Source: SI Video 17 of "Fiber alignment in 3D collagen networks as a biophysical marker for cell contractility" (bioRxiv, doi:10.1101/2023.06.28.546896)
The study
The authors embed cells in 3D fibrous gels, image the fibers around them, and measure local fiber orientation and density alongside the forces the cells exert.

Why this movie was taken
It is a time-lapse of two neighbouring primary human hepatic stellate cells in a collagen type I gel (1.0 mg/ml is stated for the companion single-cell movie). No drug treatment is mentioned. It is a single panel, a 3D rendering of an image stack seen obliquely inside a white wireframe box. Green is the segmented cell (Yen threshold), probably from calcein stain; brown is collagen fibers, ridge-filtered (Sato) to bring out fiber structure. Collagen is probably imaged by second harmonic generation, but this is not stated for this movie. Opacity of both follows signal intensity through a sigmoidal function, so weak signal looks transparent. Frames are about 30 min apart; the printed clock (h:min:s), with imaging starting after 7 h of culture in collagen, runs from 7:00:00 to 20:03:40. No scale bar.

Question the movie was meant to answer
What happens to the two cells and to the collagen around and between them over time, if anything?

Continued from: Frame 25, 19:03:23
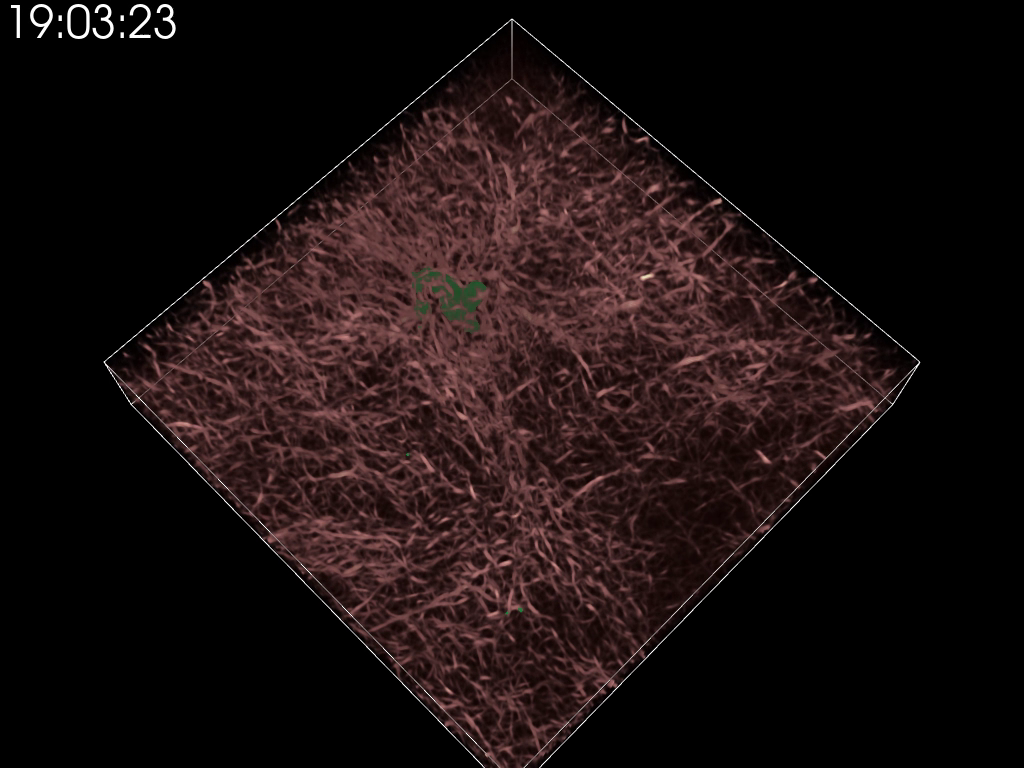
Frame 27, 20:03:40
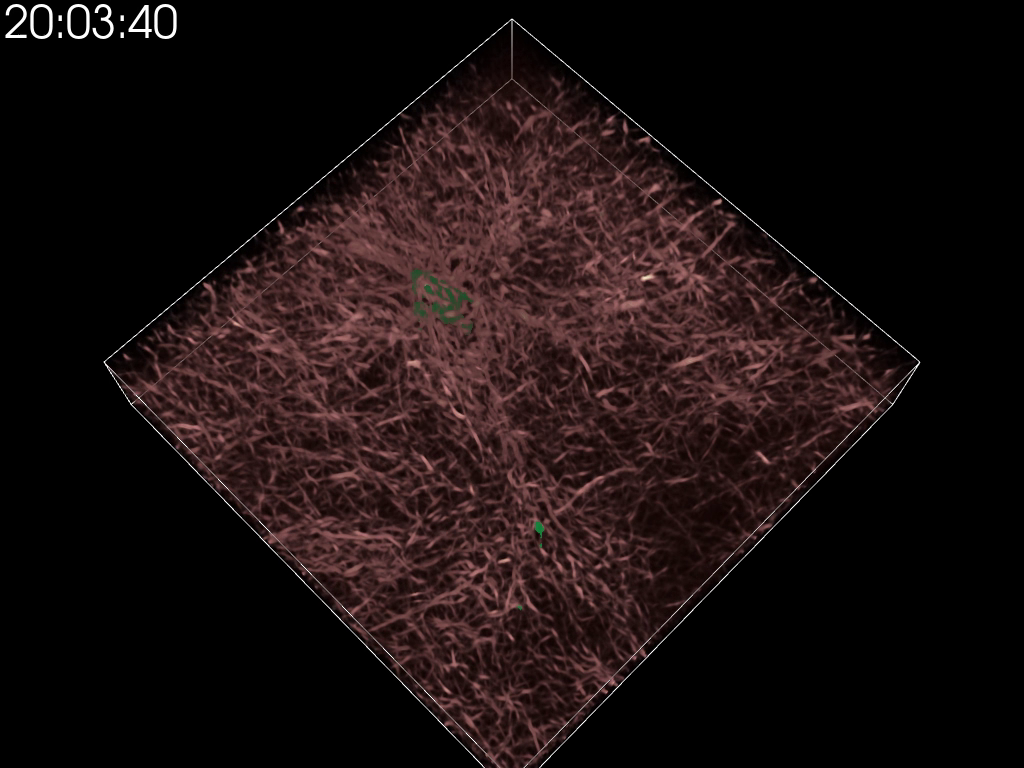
The link is still in place at the end, thinner and less ordered than at the start, and a small labelled body has reappeared near the neighbour's old site. By 19:33 it has two lobes on the band; by 20:03 its outline has halved and most of it sits in the lobe nearer the larger cell, with a thin tail behind. Cytoplasm may be moving forward along the fibers while the rear withdraws, or the rear lobe may be leaving the imaged volume. It is far smaller than the neighbour first appeared, so it is probably part of that cell, or one of its processes, coming back into view; a third cell is possible. The return supports displacement over death.

The larger stellate cell retracts the lobe beside its link-facing prong and becomes patchy inside, while the prong and the outer edge of its side extension hold. It is much fainter than the returning body, so weak dye signal or spreading into thin sheets may explain the holes.

The band regains a little density without becoming better aligned, too little to show renewed loading. Flanking fibers hardly move over this last hour. Since 7:00, however, the matrix on either side has moved in toward the cell–cell axis, closing by about 10% of the distance between the cells. The cells have thus gathered collagen between them, while alignment along the link fell; tension itself is unmeasured.

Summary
Hepatic stellate cells probably pull collagen through adhesions at their process tips; fibers align under tension, and aligned tracts can guide later processes. At 7:00 a star-shaped cell and a compact neighbour were already joined by a dense, aligned band. By 9:30 flanking matrix was moving in toward it and long strands spanned the gap; the larger cell's apparent loss of arms was mostly a shared drop in detected signal. By 11:01 that cell was a spindle lying across the band; by 12:31 it had sent a slender process into it. Its opposite tip separated by 13:31, apparently rejoined by 15:32 and was withdrawn by 16:02. Its rear arm retracted between 17:02 and 18:33, while a prong facing the band largely held. The neighbour's outline shrank stepwise after 12:31, to a dot at 15:02 and almost nothing by 16:32, as the band beside it lost alignment. A small body appeared near its site by 19:33, probably part of the same cell. The band persisted to 20:03, sparser and less ordered than before.

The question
Partly answered. The larger cell repeatedly exchanges processes while shifting only slightly, and the cells do not clearly approach each other. The matrix on either side of their axis moves inward, closing by about 10% of the cell–cell distance over 13 h, much of it by 11:00. The band itself does not strengthen steadily: its density relative to its flanks is similar at 7:00 and 9:30–13:00, is lowest near 18:00 and recovers slightly by 20:03, while alignment drops mainly after 13:00, most beside the neighbour. Flanking fibers keep their pattern, so this decline is mostly local. Collagen on the larger cell's far side becomes somewhat more radial. The movie does not show how the band first formed, whether tension persists, or which cell maintains it. Dimming and thresholding limit the later cell outlines.

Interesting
1. Matrix is drawn in from both flanks, yet the link loses alignment as the neighbour disappears from view. Sustained order may need pull at both ends, while a remnant is kept by lasting rearrangement, as collagen bundles between breast cancer cell pairs partly survive loss of traction [PMC5635002]. Convergence: fairly confident; cause: open. Inhibit myosin or ablate one cell, and measure recoil and fiber order at each end.

2. The larger cell's new process enters the existing band at 12:31, suggesting that one cell's tracts guide another's protrusions, as reported for fibroblast pairs [PMC11244807]. Low to moderate confidence: one faint, broken process. Compare protrusion angles with prior fiber orientation across many pairs, and in gels prealigned without a partner.

3. A swollen tip separates and then rejoins between 13:31 and 15:32. A thin tether, or a neck outside the imaged volume, could let the cell recover a stranded adhesive end; a third cell or overlap in depth could mimic this. Low to moderate confidence. Use a membrane label, distinct dyes per cell and faster, deeper stacks.

